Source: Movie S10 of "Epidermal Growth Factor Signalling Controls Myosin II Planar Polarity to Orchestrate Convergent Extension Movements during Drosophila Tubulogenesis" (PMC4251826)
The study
The authors use live imaging and genetics in Drosophila embryos to ask how the renal (Malpighian) tubules change from short, thick buds into long, narrow tubes without cell division, and what controls the cell movements involved.

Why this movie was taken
It is part of the basic description of Myosin II in unperturbed tubules. It is an enlarged view of a single cell, taken from a wider movie (Movie S9) of about ten cells in the distal region of an anterior tubule at stage 14. The embryo is mutant for the myosin light chain gene sqh (sqhAX3) and rescued by Sqh::GFP, so the white signal reports Myosin II; cell membranes are not labelled. Confocal view of the basal-most few µm of the cells. Single panel, anterior left and dorsal up; in the related figure, distal is to the right. 150 frames, about 8 s apart by the printed clock (min:s), 00:00 to 19:52. No scale bar; tubule cells are about 5 µm across.

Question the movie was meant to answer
How is Myosin II distributed at the basal side of a tubule cell, and does this change over time?

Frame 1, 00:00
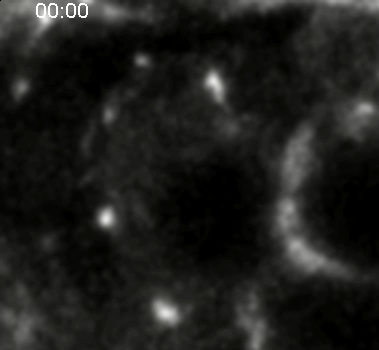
The Malpighian tubule is a single-layered epithelial tube, and at stage 14 it lengthens by rearrangement: cells that have stopped dividing exchange neighbours around the circumference, so the tube narrows as it extends. Each cell has its apical surface toward the lumen and its basal surface toward the outside, where this view lies. Myosin II filaments pull on actin and can tighten the cortex or shorten cell contacts. In other extending epithelia, such as the fly germband, polarised and often pulsed myosin biases such exchanges. Sqh::GFP replaces the missing endogenous light chain here, so the signal should follow working motor, though brightness reports its amount rather than force. The movie asks whether basal myosin is uniform or concentrated on one side of a cell, and whether that pattern is steady.

At the start, basal Myosin II is already uneven. Compact foci are scattered around a broad, dim central area, while a longer curved band wraps the proximal side of a dark region lying more distally. That band is probably a cortical crescent in the distal cell, its dark interior being myosin-poor cytoplasm or nucleus, but without a membrane marker it could belong to the cell on either side. One frame cannot show whether it pulses.

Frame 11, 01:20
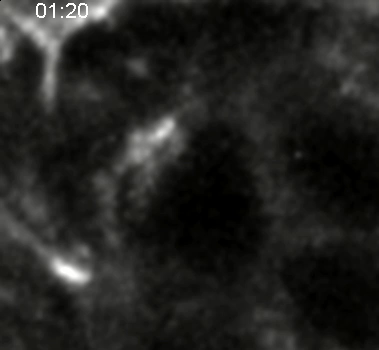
Basal Myosin II is assembling and dispersing in pulses lasting about a minute, so the starting pattern was a snapshot of a changing one. Within 24 s the distal crescent shortens to roughly half its length and brightens strongly, as expected if an actomyosin network contracts and concentrates its motors, probably while recruiting more. It then shrinks to a compact spot by 00:40 and is only a diffuse trace by 00:56, presumably as filaments disassemble or motors detach.

As that pulse ends, others begin: myosin gathers proximally near a neighbouring cell, and from 01:04 a faint strand along the proximal-dorsal edge of the central cell's dark region thickens into a bright patch. Rises and falls at different times in different places argue against focus drift alone. Both the crescent and the new patch lie proximal to a dark cell interior, hinting at a shared proximal bias, though without membranes their owners remain uncertain and repetition at one site is not yet shown.

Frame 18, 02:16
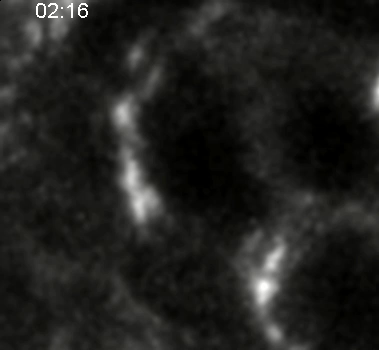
The central cell is now concentrating basal Myosin II along its proximal side, and a neighbouring cell starts a similar pulse, which strengthens the case for a shared proximal bias. From 01:20 to 01:36 the proximal-dorsal patch brightens as splayed strands merge into a denser mesh, as expected of a contracting, motor-recruiting network. By 01:52 its brightest part lies further ventrally, and from 02:00 it lengthens into a crescent along the proximal edge of the dark interior. Contractile flow or local loss and reassembly could cause this shift; the signal cannot separate them.

The ventral-distal neighbour shows a thin proximal arc at 01:52 that thickens by 02:16, while the proximal-ventral spot has gone, so cells are not pulsing in unison. The central pulse has already lasted over 70 s, so "about a minute" was too short for it. Probably these pulses pull on the cell's proximal side, but without membranes neither shortening contacts nor neighbour exchange can be read here.

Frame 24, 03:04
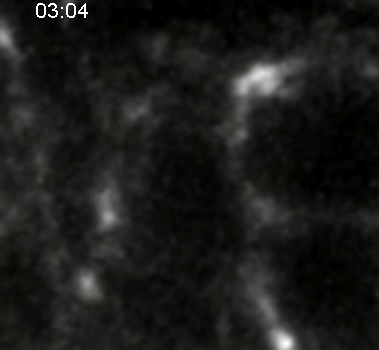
The central cell's pulse fades as its ventral-distal neighbour peaks, and a third cell then begins to accumulate Myosin II, so the motor is assembled and lost cell by cell rather than across the tissue. By 02:32 the central crescent has become a thin, smooth arc, as expected if a loose mesh tightens into a cable. Its ventral half fades first, while the dorsal part shortens into a compact spot by 02:56 and is almost gone by 03:04; only a weak patch and a small spot then remain farther ventrally, so the pulse has run for about two minutes and is nearly spent.

The neighbour's proximal arc fuses into a dense wedge by 02:32, narrows to a crescent at 02:48, then disperses from its dorsal end; its clipped peak hides how much motor gathered. Meanwhile a dorsal patch condenses at the proximal-dorsal corner of the dorsal-distal cell, extending the proximal bias to probably a third cell. Uneven loss suggests local filament turnover. The cells also shift proximally together, so this displacement alone does not show contraction.

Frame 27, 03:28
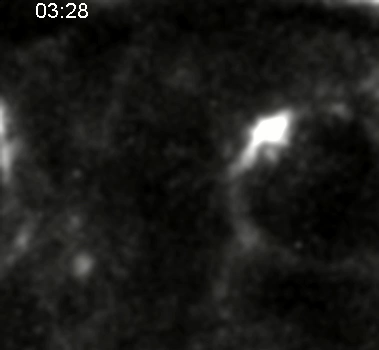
The dorsal-distal cell now drives the strongest pulse. Myosin II at its proximal-dorsal corner goes from a loose patch to a dense, saturated focus by 03:12, and by 03:28 the focus has broadened into a wedge. A tail still runs ventrally along the cell's proximal edge, and a short strand reaches into its interior. This suggests that a cortical network is contracting while more motor is recruited; contraction alone should shrink the patch, but clipping hides the total gain.

The central cell's remaining ventral patch tightens into a spot at 03:12, then dims. The ventral-distal neighbour's visible strand disperses, though its brightest part may have left the field. Another strand strengthens at the proximal border of the view, its owner uncertain.

The tissue moves ventrally as a whole, but the focus travels somewhat farther than the same cell's ventral-proximal corner. That slight approach could reflect local shortening or myosin redistribution; without membranes it cannot be assigned to a contact.

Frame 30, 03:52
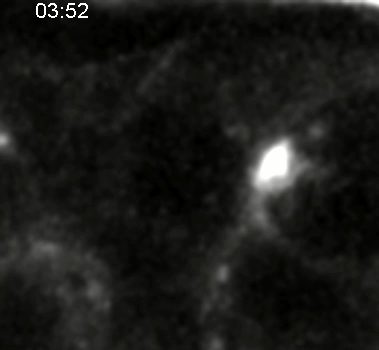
The dorsal-distal cell now moves its Myosin II focus ventrally along its proximal side, towards its ventral-proximal corner. The gap between them roughly halves in 24 s. About two thirds of that closing comes from the focus, which travels about 1 µm ventrally, while the corner moves only about 0.5 µm dorsally and slightly distally. Shared tissue drift cannot bring them together, but the unequal contributions favour myosin flowing along the cortex, or being lost dorsally and recruited ventrally, over a collapsing edge. The corner's small shift leaves room for slight local shortening. Without membranes neither a shrinking contact nor a neighbour exchange is established.

The focus loses its long tail and its saturated core becomes more compact, while faint strands reach distally into the cell, as if a contracting network were drawing in its surroundings.

The strand at the proximal border briefly intensifies, then contracts to a spot at the edge of view. The proximal-ventral spot disperses by 03:36, and a dim mesh follows nearby, too weak and uncertain in ownership to call a pulse.

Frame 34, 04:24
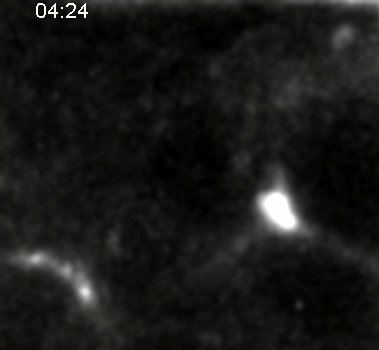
The dorsal-distal cell carries its basal Myosin II focus along its proximal side until, by 04:08, it reaches the ventral-proximal corner, where faint strands of three apparent cell edges meet. The proximal edge itself has not collapsed: the cell's dark interior still extends well dorsal to the focus at 04:16 and 04:24, with a faint outline around its old dorsal end. Cortical flow, or loss dorsally with assembly ventrally, therefore explains most of the closing gap. The short dorsal tail suggests flow, and the still-saturated core shows that this pulse has not ended.

The ventral-distal cell's proximal edge carries a small focus that brightens as it approaches the same corner, then fades by 04:24.

The dim proximal-ventral mesh did become a pulse, condensing into a thin, beaded arc, probably as its filaments contract and bundle. The arc could line the central cell's proximal-ventral edge or the distal side of the neighbouring cell, so it cannot yet test the proximal bias.

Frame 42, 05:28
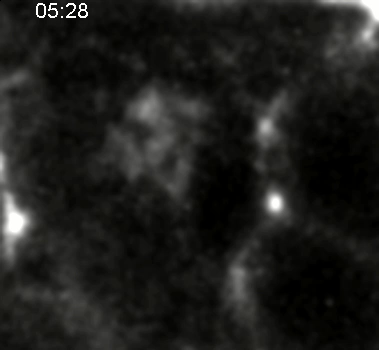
The dorsal-distal cell is ending its long pulse while myosin builds up again at sites used before, the first good evidence of repeated pulses. The corner focus stays in place and shrinks from a saturated wedge to a small spot, so net motor loss now outweighs flow. Before it is gone, a new spot forms farther dorsally on the same proximal edge by 05:20, and a loose strand appears along the ventral-distal cell's proximal edge, roughly three and a half minutes after its earlier arc began.

The central cell meanwhile assembles a mesh across its basal surface, from sparse strands at 04:56 to a broad, coarser network by 05:28. Basal myosin is therefore not confined to the proximal cortex; whether this mesh feeds a crescent is not yet visible.

The proximal-ventral arc loses its beads by 04:48 and draws back towards the proximal border, leaving a thin rim over a dark interior until about 05:20. It therefore probably belongs to the neighbouring cell, on a side that does not fit the proximal bias. Beads farther dorsally at the border coalesce into a bright focus by 05:20, over 4 µm proximal to the central cell's mesh and so probably in another cell.

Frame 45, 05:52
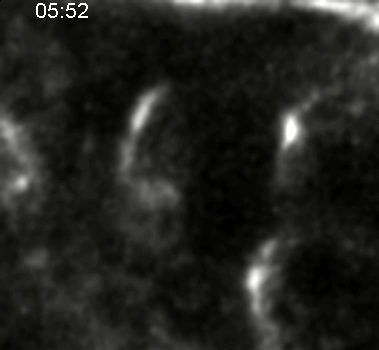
The central cell is resolving its basal mesh into a proximal crescent, which ties the two states together and gives this cell a second pulse at the same place. The mesh first tightens around a brighter proximal-dorsal patch; by 05:44 a thin arc has formed there, with a diffuse remnant beside it. By 05:52 the arc extends ventrally and the remnant shrinks to a dim ventral patch. Filaments drawn to the cortex could explain this, as could mesh loss with new cortical assembly. The repeat comes roughly four minutes after the first crescent.

The dorsal-distal cell loses its ventral corner spot while the dorsal spot becomes saturated, shifting myosin back dorsally. The ventral-distal cell's strand thickens into a crescent, so all three cells now carry proximal myosin together, although their earlier peaks were staggered.

The fading focus at the proximal border lies well proximal to the new arc, which confirms that it belongs outside the central cell.

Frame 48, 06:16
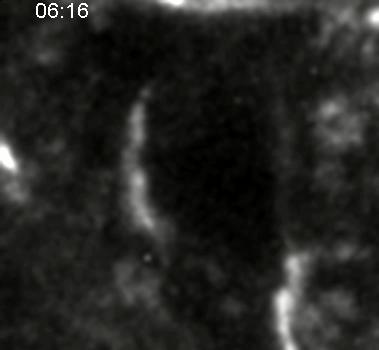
The three cells fall out of step again as their shared phase of proximal Myosin II ends. The dorsal-distal cell empties its proximal side fastest: its saturated spot loosens into an oblique strand by 06:00, breaks into a mesh by 06:08, and leaves only a dim patch farther distally. Loss of cortical filaments with weak assembly inside the cell, or relaxation of a contracted network, could explain this.

The central cell extends its crescent along the whole proximal edge by 06:00. Its dorsal part then dims while the ventral part sharpens, repeating the dorsal-to-ventral shift of its first pulse. The remnant mesh is absorbed into, or replaced by, this arc.

The ventral-distal cell's crescent peaks around 06:08, straightens and moves distally while the central crescent barely shifts distally. Shared drift cannot account for that difference, so the cell is probably drawing its proximal edge inward, though without membranes myosin redistribution remains possible.

Near the proximal border, the supposedly fading focus gives way to a strand that condenses into another bright focus.

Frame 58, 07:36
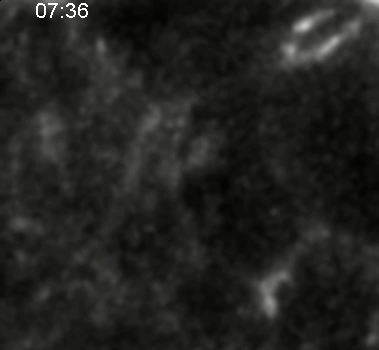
The ventral-distal cell now appears to draw in its proximal side and then let it out again, the best sign so far that a myosin pulse deforms a cell. As its crescent broadens into a mesh, its dark interior disappears and the mesh shrinks to a focus farther distally by 07:12. The faint line between the central cell and its distal neighbours tilts with it: its ventral end moves distally by roughly 1.5 µm by 06:56, while its dorsal end moves proximally by about 1 µm beside the dorsal-distal cell. By 07:36 the dark interior is back, with a new strand near the old proximal position, so any contraction was reversed. A basal network tightening and then disassembling would explain this; a focus change could contribute.

The central cell ends its second pulse by gathering myosin into its ventral-proximal cortex, in a focus with a separate spot farther ventrally by 06:32. The focus is saturated at 06:40 and nearly gone by 06:56, too fast for dilution by drift. From 07:04 a looser mesh forms near the proximal-dorsal corner, but it spreads into faint strands by 07:36.

Dorsal to the dorsal-distal cell's dark interior, one strand becomes two, forming a narrow loop of unclear ownership.

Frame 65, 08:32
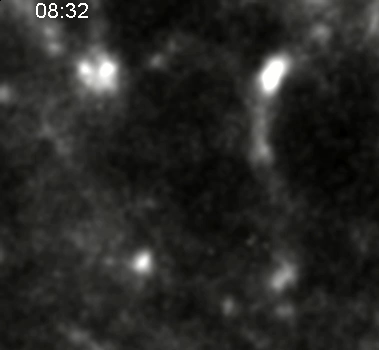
The dorsal-distal cell starts another pulse along its proximal side, so the proximal bias recurs without keeping a fixed period. A faint line of Myosin II traces the whole proximal edge by 08:00. Its dorsal end then intensifies to a saturated focus by 08:24, while a weaker tail persists ventrally. Rapid local recruitment, probably with contraction, explains this better than drift. The nearby loop breaks up as this happens; its ventral strand leads toward the focus, so that strand may have lined this cell's dorsal edge.

The central cell's loose mesh yields only a small focus on its proximal edge, which moves dorsally and fades by 08:16. Separately, an oblique strand running down from the dorsal side of the tubule thickens and compacts into a bright double spot by 08:32. This spot lies about 1 µm proximal to the central cell's dark interior, so it may belong to a neighbouring cell. A V-shaped ventral patch also condenses while shifting proximally and dorsally, perhaps at the central cell's ventral corner, though its owner is uncertain.

The ventral-distal cell's strand becomes a bright focus, then weakens by 08:32, so it passes its peak as the dorsal-distal cell is still building.

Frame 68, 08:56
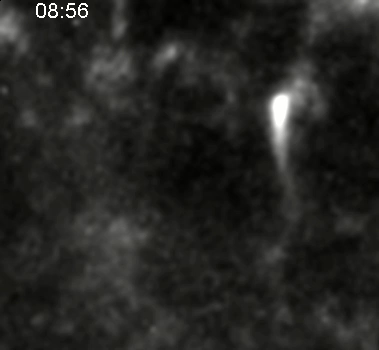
The dorsal-distal cell sustains its proximal pulse while Myosin II in its neighbours disperses, so the three cells are out of step again. Its still-saturated focus moves ventrally along the proximal edge, and the beaded tail becomes a smooth, tapering wedge continuous with the core. This repeats the dorsal-to-ventral shift of the cell's earlier pulse. Cortical flow into a tightening cable, or dorsal loss with ventral recruitment, would fit. A loose mesh appears just distal and dorsal to the focus by 08:48, perhaps network left behind or newly assembled.

The bright double spot loosens into an oblique streak that dims and moves proximally and dorsally, leaving the view's proximal side almost empty by 08:56. It travels about 2.5 µm in 24 s while the neighbouring foci hardly shift, so it is unlikely to have been fixed to the central cell's proximal edge. Near that cell's dorsal end a dim patch and, more distally, a short strand appear by 08:56. The ventral focus, of uncertain ownership, spreads into a diffuse cloud, as expected if a contracted network relaxes or its filaments disassemble. The ventral-distal cell's proximal myosin dwindles to a faint trace, completing its decline.

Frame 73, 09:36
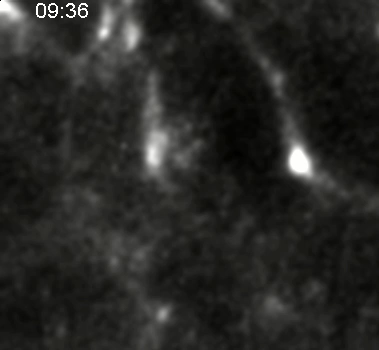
The dorsal-distal cell again carries its Myosin II focus ventrally along the proximal side, while the central cell builds its third clear proximal pulse. In the dorsal-distal cell, the saturated wedge reaches the ventral-proximal corner by 09:28, bends around it and becomes compact by 09:36. The corner shifts slightly dorsally as the focus approaches, but a thin, beaded strand still runs far dorsally from it, probably along the proximal edge. As in the earlier pulse, cortical flow or sequential recruitment and loss therefore fits better than collapse of that edge. A weaker arm along the ventral edge suggests a cortical network pulled into, or newly assembled at, the corner.

In the central cell, the short strand at the dorsal end lengthens ventrally along the proximal side by 09:12, then gathers a mesh and brightens at its ventral end. The dorsal-to-ventral order now recurs in both cells. The dim patch just proximal to that strand stays separate and resolves into paired foci near the dorsal neighbour, their owners uncertain.

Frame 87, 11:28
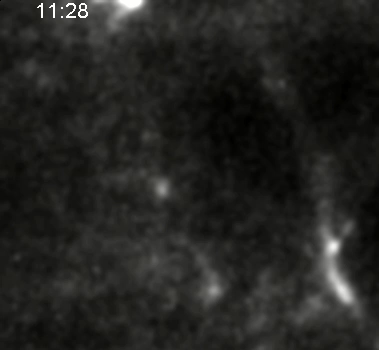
The dorsal-distal and central cells lose most of their basal Myosin II, while the ventral-distal cell builds a new proximal crescent, so lulls and pulses remain staggered. In the dorsal-distal cell, the saturated corner focus vanishes by 09:52 while the proximal edge brightens as a smooth strand. This strand then shortens toward its dorsal end and has almost gone by 10:32. That reverses the earlier dorsal-to-ventral order, so the order I described is not fixed; local recruitment and loss probably contribute alongside any flow.

The central cell's proximal myosin tightens into a saturated spot by 09:52, then dims, ending its third pulse. Farther ventrally, foci at 09:52 spread into an oblique band by 10:16, probably along the cell's proximal-ventral edge, which condenses at 10:32 and disperses by 10:48. A proximal-dorsal patch at 10:32 also disperses without forming a crescent.

The ventral-distal cell's loose mesh becomes a sharp crescent by 11:28, probably by contraction with recruitment. A fine line continues dorsally from it along the dorsal-distal cell's proximal edge, so that edge is still long. The short spur at the crescent's dorsal end could be a three-cell corner or a side strand.

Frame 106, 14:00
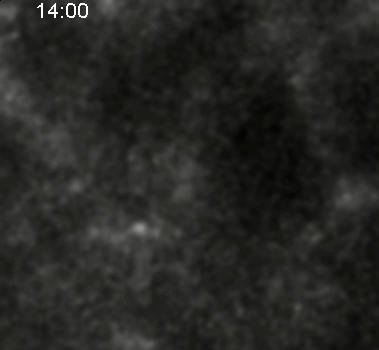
All three cells enter a lull in basal Myosin II after a last round of staggered proximal pulses. The ventral-distal cell's crescent compacts into a saturated focus by 11:36, breaks into beads along the same edge by 12:16 and leaves only a faint outline by 12:32, as expected if a contracted network then loses its filaments. As it declines, the central cell builds its fourth pulse: a wedge at its ventral-proximal corner compacts into a saturated focus at 12:24–12:32 and is gone by 12:48. Meanwhile a ladder-like mesh assembles farther dorsally from 12:16 and narrows to a thin proximal crescent by 12:56, so a mesh again precedes a crescent, now a weak one. It shrinks to a spot by 13:20. The dorsal-distal cell makes only brief, small foci on its proximal side.

From 13:28 mostly faint strands, haze and small spots remain, including a dim band proximal and ventral to the central cell's dark interior. Staggered losses suggest real disassembly, though a slight focus shift could deepen the lull.

The fork that persists from 11:52, dorsal to the spur seen at 11:28, is probably the true three-cell corner.

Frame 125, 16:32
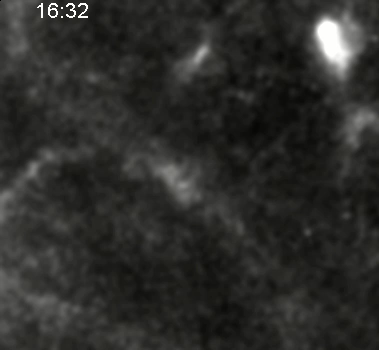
The lull ends as the cell with the dark interior, probably the central cell, rebuilds Myosin II along its proximal side, so this pattern recurs after a nearly empty basal surface. A faint strand at 14:24 gains a dense dorsal patch by 14:48, then becomes a beaded cable spanning the edge by 15:12; a separate saturated spot near the cell's dorsal end, distal to the cable, comes and goes between 14:40 and 15:12. By 15:44 the cable has split into a saturated dorsal spot, joined by a thin strand to a splayed ventral mesh. Contraction toward two anchored ends, or disassembly between them, could explain this; the spot then dims to a short streak.

The distal neighbour takes over with the same proximal bias: a thin arc on its proximal side at 15:52 becomes two ring-like clusters by 16:08. Both condense by 16:16; the dorsal one becomes a large saturated focus while the ventral one, near a cell corner, fades by 16:32.

Between 16:08 and 16:32 the ventral networks of both cells move dorsally by over 2 µm, more than their dorsal foci. Their edges may be shortening, but rotation of the curved tube or myosin turnover could do the same. A cell entering proximal-ventrally has a thin arc, too faint to weigh.

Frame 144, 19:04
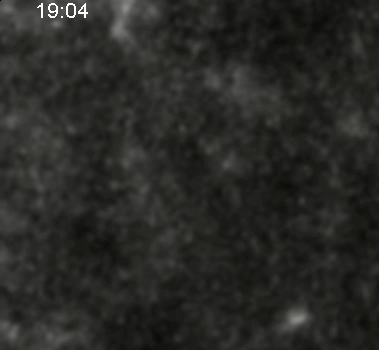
The cells in this field enter another lull in basal Myosin II as the round of pulses ends. The distal neighbour loses motor fast: its saturated focus narrows to a streak by 16:56 and leaves at most a faint patch by 17:20, probably through filament disassembly. The central cell's dorsal streak rebrightens into a broader focus at 16:56–17:04, then travels ventrally by about 3 µm in 40 s and frays into a V-shaped network by 17:28. Its ventral mesh disperses into a string of beads, and one bead farther ventrally stays in place meanwhile, so this is movement along the cortex or stepwise assembly and loss rather than tissue drift. It again runs from dorsal to ventral, and it weakens my suggestion at 16:32 that the edges were shortening.

A lumpy ventral band gathers by 17:52, compacts at 18:00 and disperses by 18:40 without becoming saturated, and a dorsal streak at 18:16 also weakens. The thin arc of the cell entering proximal-ventrally is gone by 16:56.

By 19:04 only haze, a short dorsal strand and a new small ventral focus remain. Cell outlines are lost here, so these have no clear owners, and a focus shift could deepen the lull.

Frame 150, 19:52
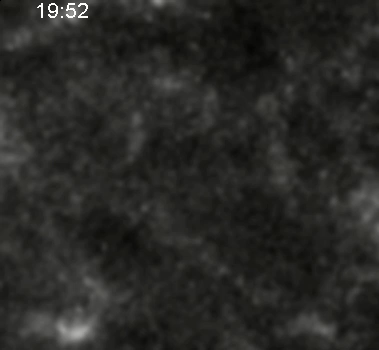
The tubule cells end the movie with Myosin II still low across most of the basal surface, but one new build-up begins proximal-ventrally. Faint patches there gather into a beaded band by 19:36, which becomes a compact, cup-shaped focus by 19:52, with a weak strand reaching dorsally and distally. Recruitment followed by contraction would fit, although partial loss at the band's proximal end could also compact it. This bright signal so late argues against bleaching as the whole cause of the lull. Its owner is unclear, so it does not test the proximal bias.

Elsewhere, the dorsal motor focus peaks around 19:20, then moves out of view, and the small ventral focus spreads into a dim patch, probably as its network loosens. A faint central strand only flickers.

Across the movie, basal Myosin II is uneven and pulsatile, repeatedly enriched along what appear to be proximal cell sides. Such pulses could bias neighbour exchange, but no exchange can be confirmed without membranes.

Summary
Stage 14 tubule cells lengthen the tube by exchanging neighbours without dividing, and Myosin II supplies pulling force on their actin cortex. At the basal surface these cells repeatedly assembled and dispersed Myosin II in pulses lasting about one to three minutes. A typical pulse began as loose strands or mesh, became a crescent or dense focus, then vanished, consistent with recruitment, contraction and disassembly. The central cell built proximal pulses from 01:04, 05:44, 09:04, about 11:44 and probably 14:24. Its dorsal-distal neighbour sustained strong pulses at 02:48–05:28 and 08:00–10:32, and its ventral-distal neighbour formed crescents near 02:30, 06:08 and 11:28. Peaks were usually staggered, although all three cells carried proximal myosin at 05:52. Lulls came around 13:28–14:24 and from 17:20. In the wider movie (S9) the first reached most of the cells, but cells farther distally were pulsing strongly again from about 18:00 during the second, so that one was local; a focus shift may have deepened both. One pulse, at 06:16–07:36, probably drew a cell edge in and let it out again. No lasting shortening or neighbour exchange could be shown without membranes.

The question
The movie answers this well for change and partly for distribution. Basal Myosin II is uneven and clearly changes over time: it pulses, and between pulses it falls to haze. Its strongest accumulations recur along what appear to be proximal cell sides, seen in the central cell's crescents (02:16, 06:16), the distal neighbours' (03:28–03:52, 11:28) and again at 15:12 and 15:52. The enrichment is transient and not exclusive, because meshes also cross the basal surface (05:28), one arc probably lay on another side of a neighbour (04:24), and some foci have no clear owner (08:32, 19:52). The proximal bias is well supported until about 13:00 but rests on cell edges inferred from dark interiors. Few cells, no membrane marker and clipped peaks prevent measuring its strength, and no regular period emerged.

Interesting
1. Myosin often shifted from dorsal to ventral along a proximal edge (01:36–02:16, 03:12–04:24, 08:24–09:36, 16:48–17:28), once by about 3 µm in 40 s, but reversed at 09:52–10:32. This could be cortical flow or sequential recruitment. I am confident of the shift, not the mechanism. Faster imaging with an actin marker, plus photoconverting tagged myosin, would separate them.

2. The central cell's basal mesh gave way to a proximal crescent twice (05:28–05:52, 12:32–12:56). A medial network may feed the cortex, or the two may turn over independently. Confidence is moderate for the sequence and low for transfer. Local photobleaching of the mesh, or laser ablation with a membrane marker, could test this.

3. The ventral-distal cell's proximal edge moved distally by roughly 1.5 µm as its myosin condensed, and was back by 07:36. A pulse may deform a cell without lasting gain. In the fly germband, contractions reverse when a Rab35-based ratchet is lost (PMC5589913); whether tubule cells use a ratchet is unknown. Confidence is moderate for the movement, low for its cause, since focus could contribute. Following edge length and myosin together over many pulses with a membrane marker would show when shortening is kept.

